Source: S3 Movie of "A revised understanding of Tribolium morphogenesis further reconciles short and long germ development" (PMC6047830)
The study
The author uses live imaging, cell tracking and photoconversion labelling in embryos of the short germ beetle Tribolium castaneum to test the fate of the tissue traditionally called amnion. This epithelium forms one side of the germband (the elongating embryo) and had been presumed to be extraembryonic.

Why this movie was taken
It follows individual nuclei of the presumed amnion, in the central germband, from closure of the serosa window until after the thoracic segments form. The embryo transiently expresses H2B-venus, a histone marker (green, all nuclei); no other treatment is described. A line of nuclei in the presumed amnion at the first frame carries coloured dots. Daughters keep their parent's colour; several nuclei share cyan. Orange is mostly hidden under yellow at the start. The serosa, another extraembryonic layer, lies above the germband. Single confocal projection view; anterior left, ventral side of the egg at the bottom. Printed clock 00hr 00min to 11hr 10min, about 5 min per frame (calculated); no scale bar.

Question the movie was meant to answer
Where do the tracked nuclei of the presumed amnion go over time, and how do they behave?

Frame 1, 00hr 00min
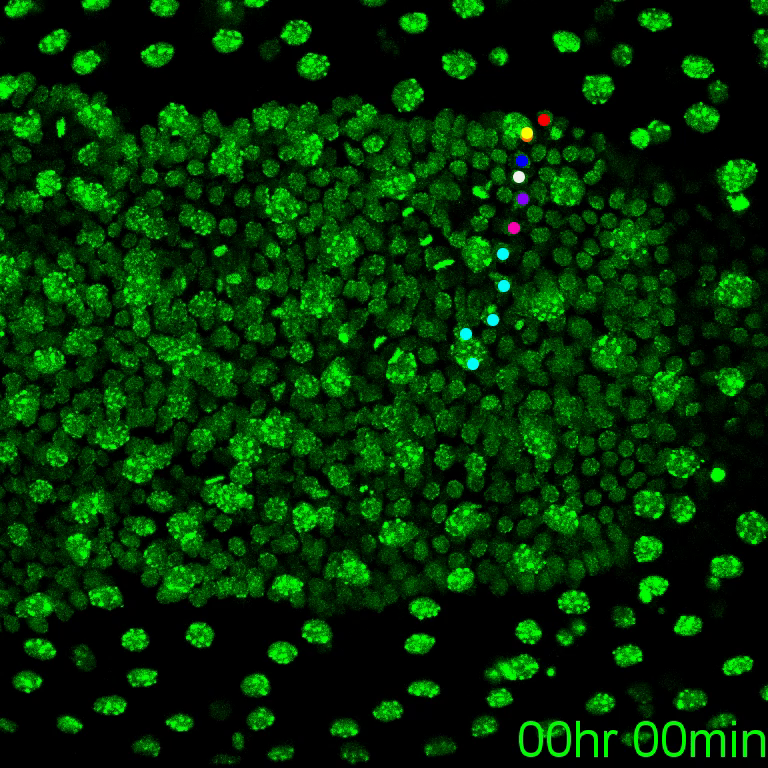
The Tribolium germband is a flattened, two-sided epithelial sac lying on the yolk. One side is thick embryonic ectoderm, the other is the presumed amnion, and the serosa encloses everything. In short germ insects the germband lengthens by convergent extension, with cells intercalating mediolaterally, and by adding posterior segments. If the presumed amnion is truly extraembryonic, its cells should remain on their own side as a thin cover. If it contributes to the embryo, they should move around the germband's edge into the ectoderm. Tracking a line of nuclei from edge to midline tests this.

At this point the serosa window has just closed, and the germband is still broad and unsegmented. H2B-venus separates the tissues: serosal nuclei are large, speckled and widely spaced over the yolk, consistent with the polyploidy known for this tissue, and others lie scattered over the germband. Beneath them, germband nuclei are small and crowded. The tracked nuclei belong to this small class, with red at the margin and cyan reaching toward the midline, so the presumed amnion does not yet look like a stretched, polyploid membrane. Compact bars of condensed chromatin near the line are metaphase plates, so germband cells are dividing, although the projection cannot always assign them to a layer.

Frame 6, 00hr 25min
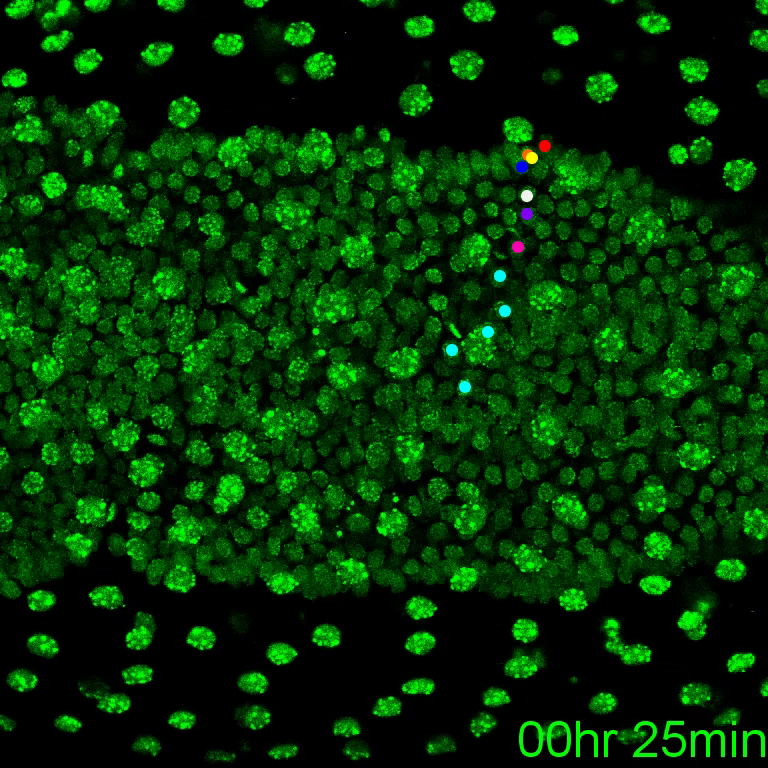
The germband has begun to lengthen and narrow, as expected of convergent extension. Its posterior tissue now fills ground that held mainly serosal nuclei, while its dorsal-side margin has drawn in. The large serosal nuclei beyond that margin and over the tracked line barely shift, so the germband is sliding beneath a nearly stationary serosa.

The tracked presumed amnion moves with the germband: red and most of the line travel inward with the margin. Blue lags, however, so it now sits much closer to yellow and red, while the gap from blue to white has widened. Crowding in projection at a curved edge could mean that cells are starting to move around it into the ectoderm, but slight rolling or local rearrangement would look similar, and no tracked nucleus has clearly crossed yet.

No tracked nucleus has visibly divided. Fewer metaphase plates lie near the line than at the start, so that local burst of division has probably passed.

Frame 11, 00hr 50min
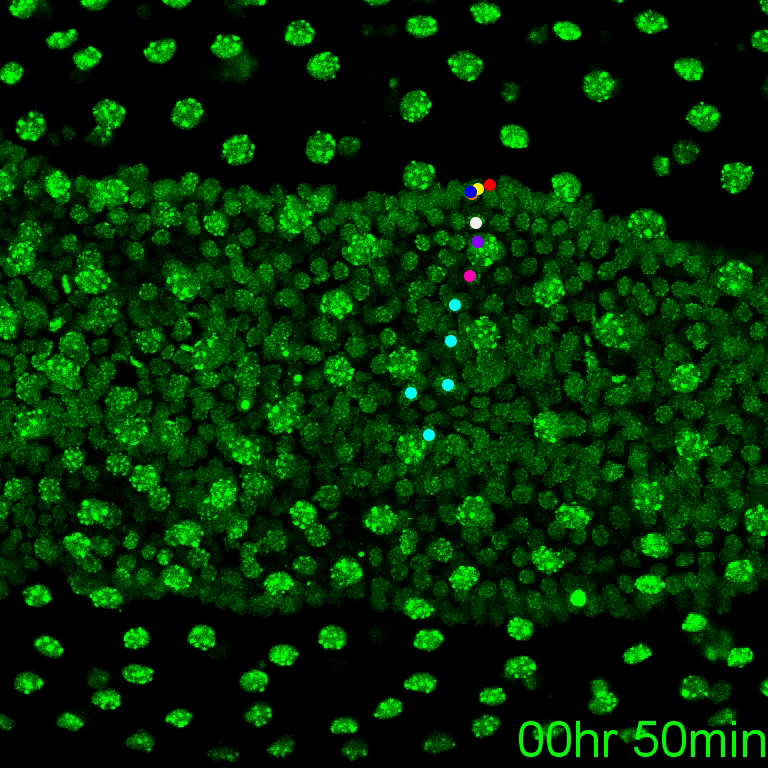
The lateral presumed amnion is turning around the germband's edge. Blue, which lay medial to orange and yellow, has drawn level with yellow at the margin, while orange now projects slightly medial to blue. White has also come nearer the edge. This order change is better explained by cells turning onto the other face than by crowding alone. The projection cannot prove the layer, but the author's companion tracking of the same embryo (S2 Movie) follows red until about 00hr 35min and yellow until about 00hr 45min, then drops them as having joined the ectoderm.

Medially, the cyan nuclei have spread apart across the germband's width even as the germband narrows slightly. This part of the presumed amnion is therefore probably stretching while its lateral part leaves over the edge.

The whole line slid anteriorly, mostly in the first ten minutes, and then toward the ventral side. Serosal nuclei hardly moved, and some once over the dorsal-side margin now overlie yolk.

Metaphase plates reappeared beside the line around 30–35 min, so the earlier note that local division had passed was premature. No tracked nucleus visibly divided.

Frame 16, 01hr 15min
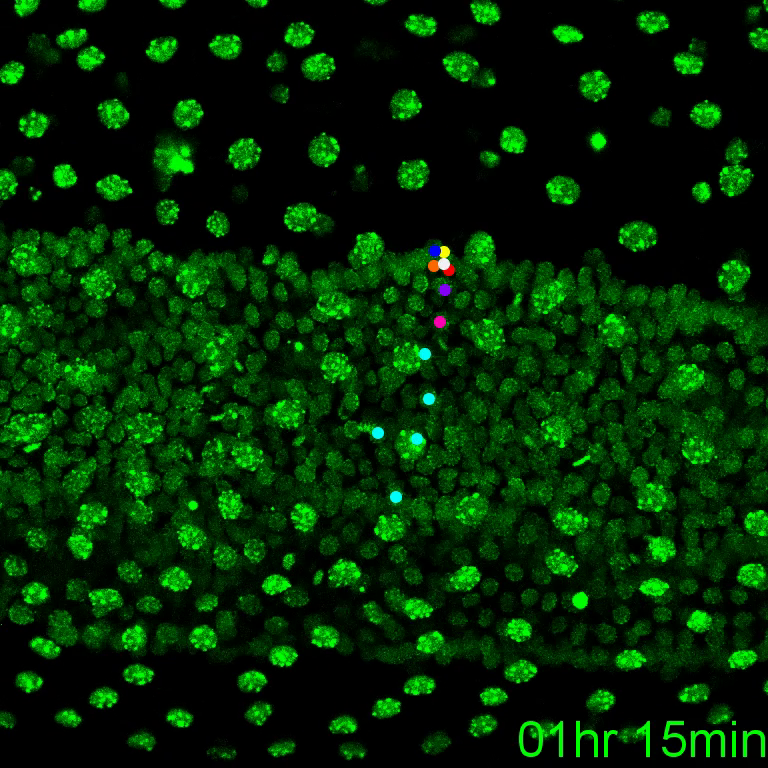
The lateral presumed amnion is now probably rolling around the germband's edge onto the ectodermal side. Red, outermost at the last note, turns back toward the midline, draws level with white by about 01hr 05min and then lies medial to it. Orange also projects medial to blue and yellow, while white, purple and magenta close in on the margin. This ordered reversal strengthens the turning interpretation: a flat sheet that was merely compressed should keep its order, though neighbour exchange remains possible and the projection does not show depth.

The cyan nuclei spread slightly farther apart while the germband ends a little narrower, so the medial presumed amnion is probably still stretching as its lateral cells leave.

The whole germband also shifts ventrally beneath the serosa, whose nuclei barely move: some now overlie yolk on the dorsal side and others overlie germband ventrally. Metaphase plates continue to appear among untracked germband nuclei, but no tracked nucleus visibly divides, so division of these cells is not driving the movement.

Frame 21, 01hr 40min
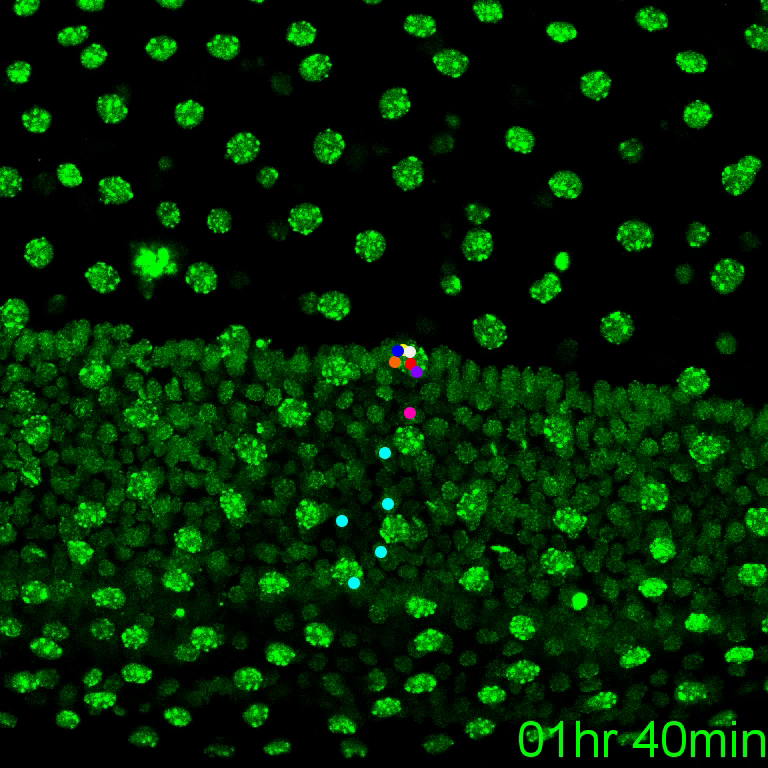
The presumed amnion keeps feeding into the germband's edge. White moves out to the margin beside blue and yellow, passing yellow by about 01hr 25min, and purple closes on the edge and nearly reaches red. Magenta follows only slightly. Red and orange stay just medial to the outermost nuclei without moving farther in. The companion tracking of this embryo already counts red and yellow as ectodermal and stops following blue after about 01hr 30min, so turned cells apparently stay close to the edge rather than running on across the ectodermal face.

The whole germband also rolls ventrally around the egg, carrying its ventral margin out of view. A bright cluster, probably in the yolk, travels with it while serosal nuclei hold position, so germband and yolk seem to turn together beneath the serosa. A brief posterior slide at 01hr 20min reverses within five minutes.

The cyan nuclei spread until about 01hr 30min, then end closer together. Continued medial stretching is therefore not supported here, though egg curvature may foreshorten them. Untracked nuclei still form metaphase plates, and no tracked nucleus visibly divides.

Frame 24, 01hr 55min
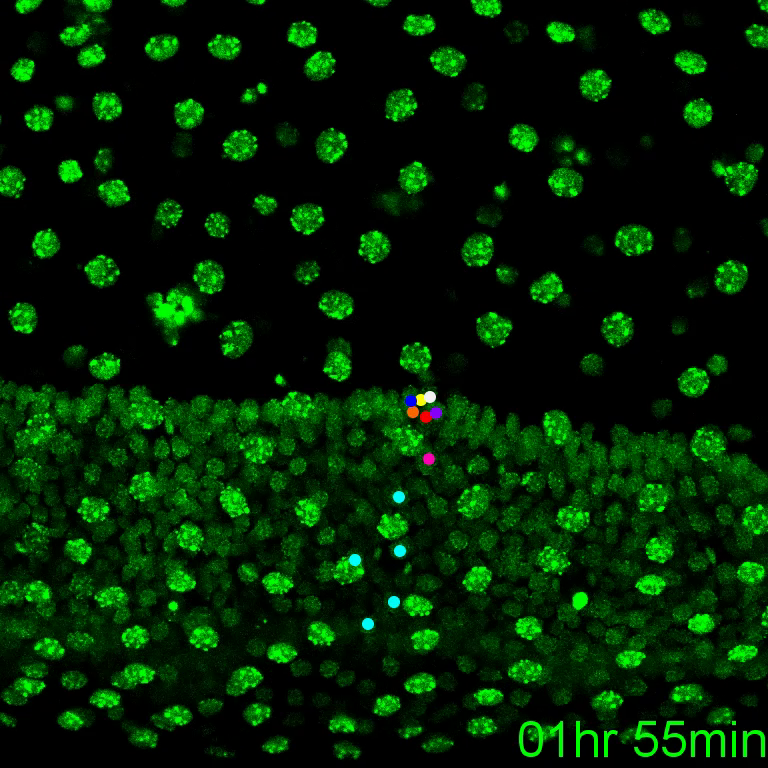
The germband keeps turning ventrally around the egg beneath a serosa that stays in place, and this accounts for most of the motion of the presumed amnion. All tracked nuclei travel ventrally together and, after about 01hr 45min, also slide posteriorly. The bright cluster follows almost exactly, which supports germband and yolk turning as one. The serosal nucleus that lay over the lateral tracked cells now overlies yolk.

Within that shared movement, the presumed amnion creeps on toward the bend. Purple gains on red, draws level by 01hr 50min and ends slightly nearer the margin, repeating the order reversal seen in its lateral neighbours. Red and orange still lie just inside the outermost nuclei, so cells that have turned advance little while others arrive behind them. Blue, yellow and white separate along the anterior-posterior axis, perhaps because the margin is lengthening as the germband extends.

The cyan nuclei largely keep their mediolateral spacing, so medial stretching remains paused in projection. No tracked nucleus visibly divides.

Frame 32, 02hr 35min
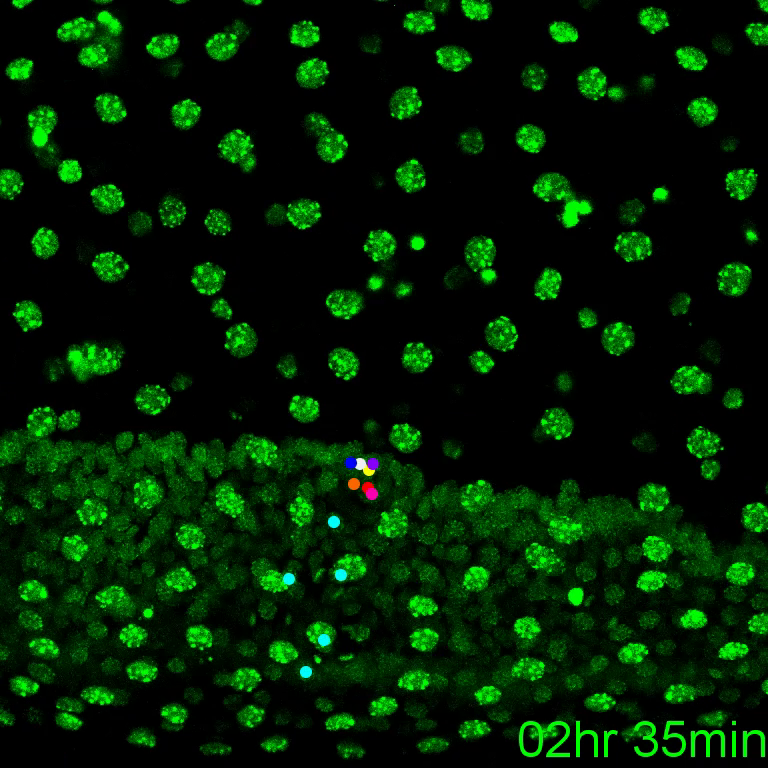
The presumed amnion is still feeding into the germband's edge, and the turning now reaches further along the line. Magenta, long the laggard, closes steadily on the lateral group from about 02hr 10min and ends almost touching red. Yellow drops medial to white and purple, so the outer positions pass to cells that started further in. By the end untracked nuclei lie outside the whole lateral group, which supports its leading cells having passed the bend onto the ectodermal face. The companion tracking of this embryo agrees: it last follows white at about 02hr 05min, while purple and magenta are still being followed.

The nearest cyan nucleus also ends closer to the margin, while the cyan nuclei spread farther apart mediolaterally. Stretching of the medial presumed amnion has therefore probably resumed, drawn toward the edge.

Germband and yolk cluster slide anteriorly and ventrally beneath the nearly fixed serosa, the ventral turn coming mostly after 02hr 15min. The lateral nuclei travel farther ventrally than the cyan ones, so rigid rotation cannot explain the convergence. Condensed chromatin near the cyan nuclei suggests division, but no tracked nucleus visibly divides.

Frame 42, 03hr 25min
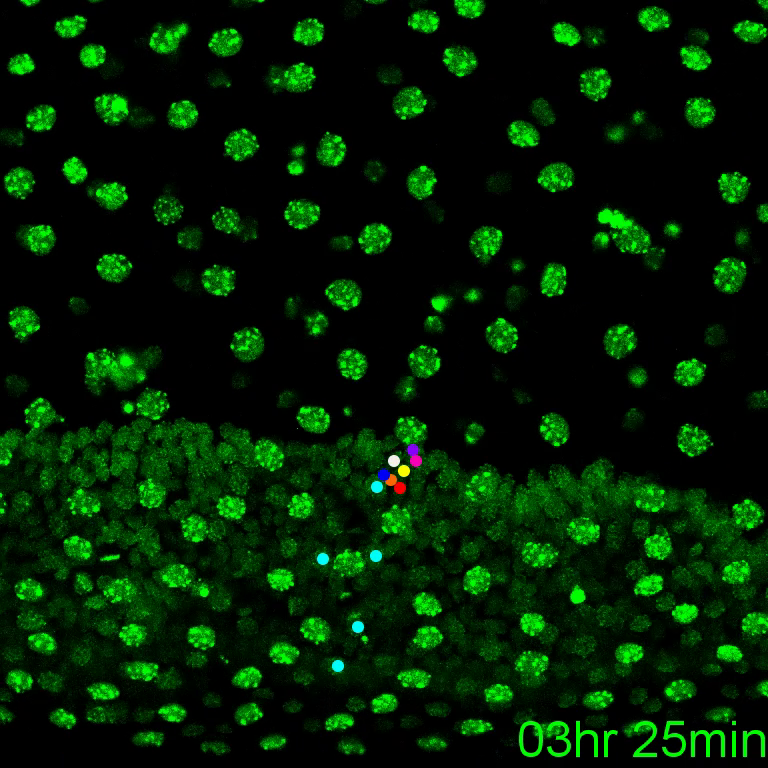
The presumed amnion keeps feeding around the germband's edge, now drawing in more medial cells. Magenta passes red almost at once, is level with yellow by about 03hr 10min and then moves outside it, while purple leads at the margin. Blue falls back medially to join orange and red. This matches cells entering the bend from one face as predecessors leave along the other: purple and magenta are probably at the bend, blue, orange and red probably beyond it, on the ectodermal side.

The nearest cyan nucleus closes steadily and draws level with red, so the lateral group now mixes cells arriving and departing, probably on different faces. The other cyan nuclei also move toward the edge, but progressively less with distance from it. Their widening spacing indicates that the medial presumed amnion is still stretching, probably pulled edgeward.

Germband and yolk cluster shift dorsally at first, then drift back ventrally, and slide posteriorly together in the last ten minutes, with the serosa moving far less. Metaphase plates appear among untracked nuclei, but no tracked nucleus visibly divides.

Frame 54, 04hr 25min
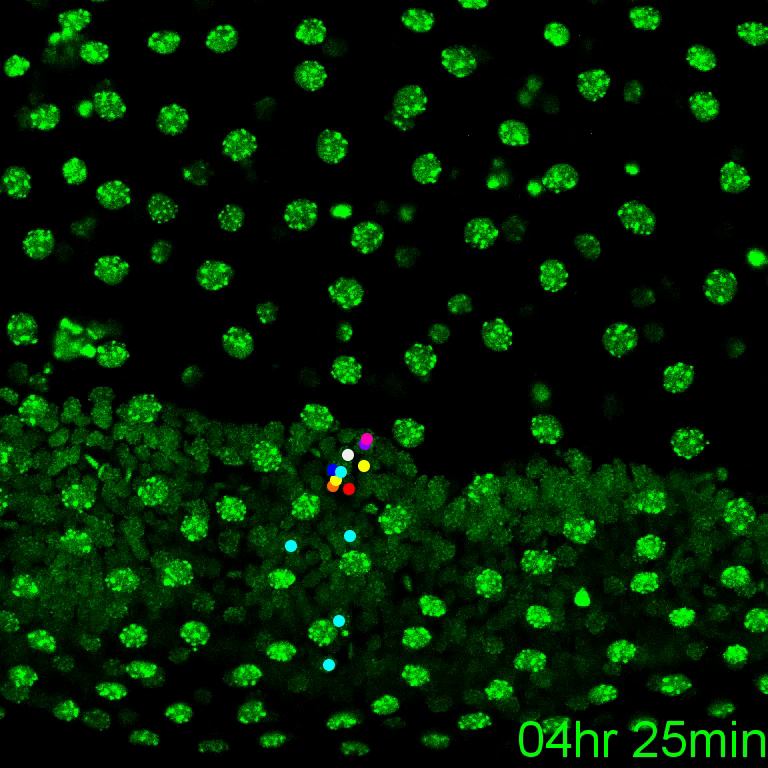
The presumed amnion continues around the germband's edge, and one of its tracked cells now divides. Two yellow nuclei appear at about 04hr 20min, the first visible division in the tracked set. Metaphase plates increase among nearby untracked nuclei from about 04hr 05min, so yellow probably joined a local burst of mitosis. Yellow had already turned hours earlier in the companion tracking, so this shows a turned cell proliferating alongside its new ectodermal neighbours and says little about cells still on the presumed amnion's own face. Division alone does not settle identity either, because the Tribolium amnion is known to divide modestly during germband extension before it becomes polyploid (PMC11274815). Yellow's division cannot have started its turning.

The lateral group spreads mediolaterally: magenta and purple reach the margin almost together while red ends farther from it, as expected if red is moving inward along the ectodermal face. The first cyan nucleus passes red and draws level with blue, probably approaching the bend on the other face. The next two cyan nuclei also close on the group while the most medial barely moves, so medial stretching continues.

Germband and yolk cluster slide anteriorly beneath the nearly fixed serosa. The lateral nuclei slide farther than the medial ones, so tissue deformation or egg curvature must add to any rigid shift.

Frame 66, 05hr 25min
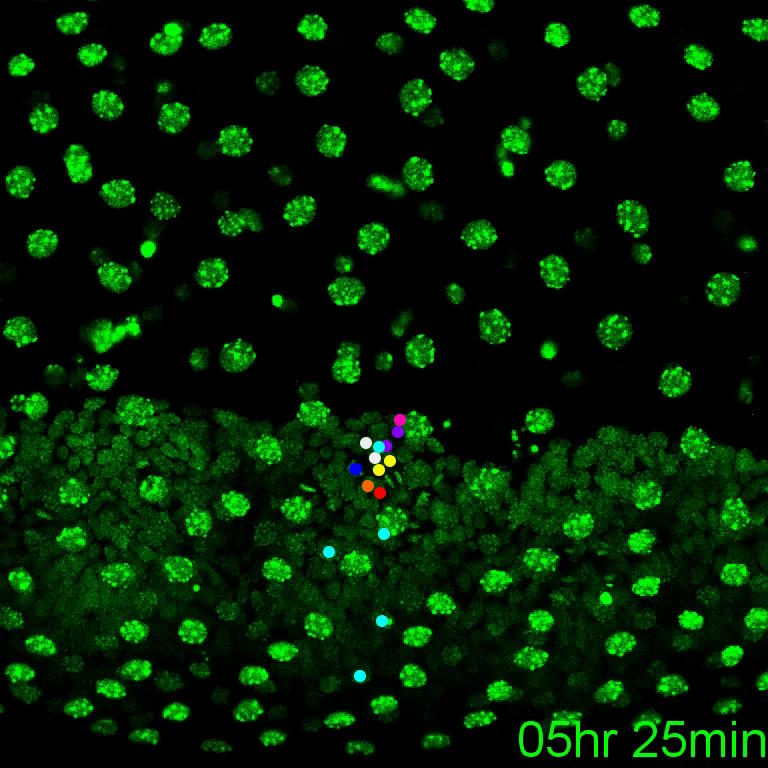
Division has now spread among the tracked cells that have turned: white and purple each become two nuclei at about 05hr 00min, some 40 min after yellow. Each new pair first separates mainly mediolaterally, and metaphase plates persist among nearby untracked nuclei. These cells are therefore cycling like germband cells, probably in a loosely shared wave. The companion tracking had already counted both as ectodermal, white about three hours before and purple later, so in these lineages division follows turning rather than starting it.

The first cyan nucleus passes outward beyond blue and both yellow nuclei to the level of a purple daughter, so originally medial presumed amnion is approaching the bend in projection. Magenta remains outermost, while red, orange and blue hold their mediolateral level. The lateral group thus spreads across the edge as the germband's margin bulges dorsally.

The second cyan nucleus barely follows the first, and the two most medial cyan nuclei also move apart, suggesting that stretching continues unevenly. A posterior slide by 04hr 35min reverses by 04hr 45min; another carries germband and yolk cluster beneath the nearly fixed serosa in the last ten minutes.

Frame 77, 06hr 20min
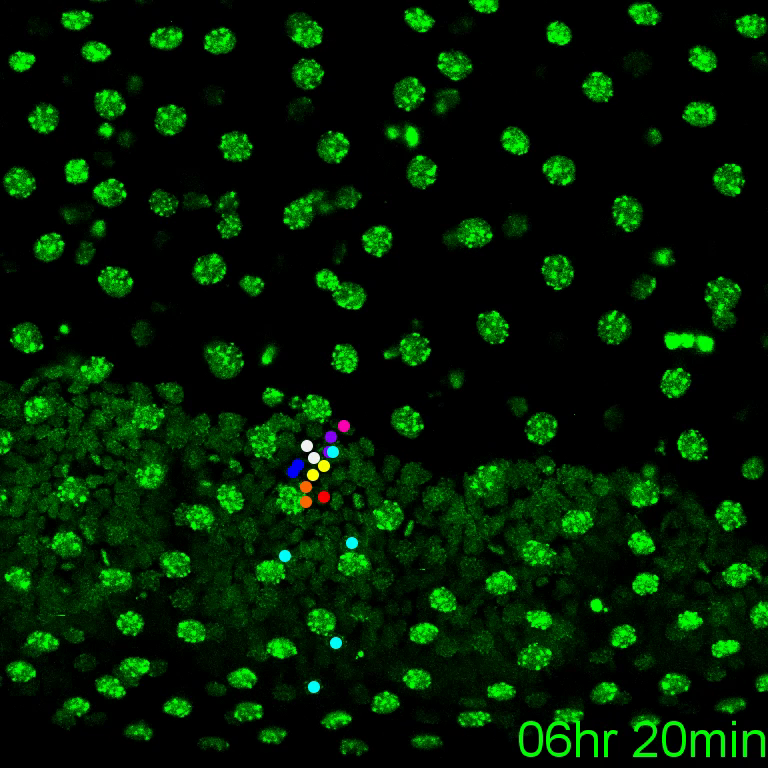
Cells derived from the presumed amnion mainly divide during this interval, while progress around the edge nearly pauses. Blue splits by 05hr 40min and orange by 06hr 20min, so five of the seven lateral lineages have now divided in about two hours. Metaphase plates among nearby untracked nuclei support loosely synchronised, germband-like proliferation. Red, magenta and the cyan nuclei have not visibly divided. The blue daughters separate, then nearly overlap again in projection, so division does not simply spread the sheet.

The first cyan nucleus stays level with a purple daughter, and magenta remains outermost. The second cyan nucleus approaches red until about 05hr 50min, then falls back, while the gap medial to it widens. Stretching there probably continues, but the two most medial nuclei draw closer.

The germband slides anteriorly, mostly within the first ten minutes, beneath a nearly fixed serosa. The cyan nuclei travel less far than the lateral group, perhaps because the two faces shear past each other, although egg curvature could contribute.

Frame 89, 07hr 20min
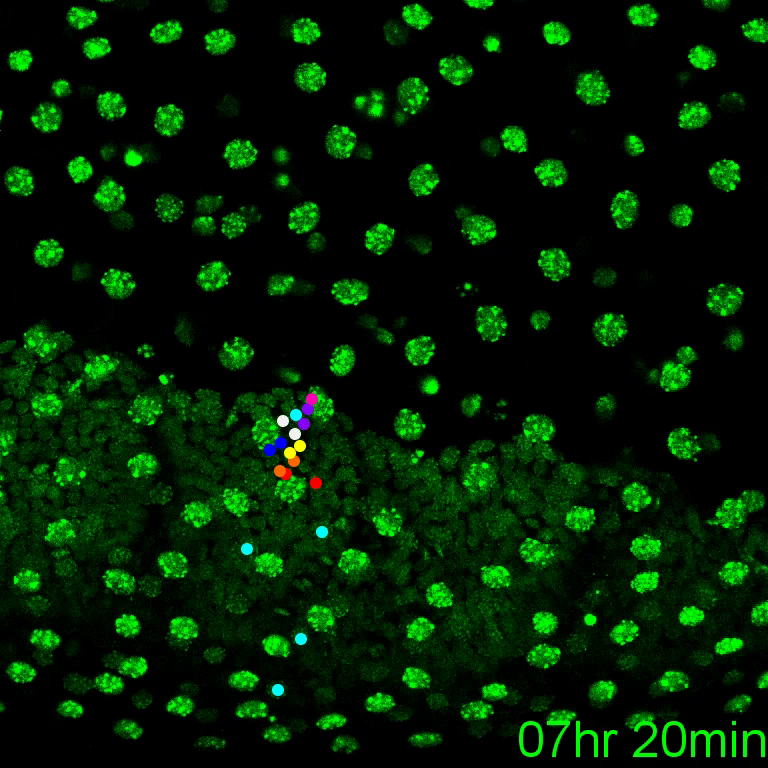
The lateral presumed amnion now lies along the germband's edge in nearly the reverse of its starting order. Red, once outermost, is innermost in this group, with orange, then yellow and blue, white, purple and magenta following toward the margin. That is what an epithelium turning around an edge should produce: the first cells over travel farthest in on the ectodermal face. Random neighbour exchange would hardly give such order. Depth is hidden in this projection, but the companion tracking of the same embryo has dropped red, yellow, blue, white and purple as ectodermal and still follows magenta at the edge.

The first cyan nucleus gains on magenta and passes the outer white nucleus, so medial presumed amnion is still being drawn to the bend. The lateral group and margin shift dorsally, mostly after 07hr 10min, while the medial cyan nuclei barely follow; stretching between them probably continues, though curvature may contribute.

Red divides after 07hr 10min, its daughters separating mainly along the anterior-posterior axis. Metaphase plates appeared nearby around 06hr 30min, so the local burst of division persisted. Magenta and the cyan nuclei have not visibly divided.

The germband slides anteriorly in the first ten minutes, this time with lateral and medial nuclei moving similarly, so the shear suggested earlier is not supported here.

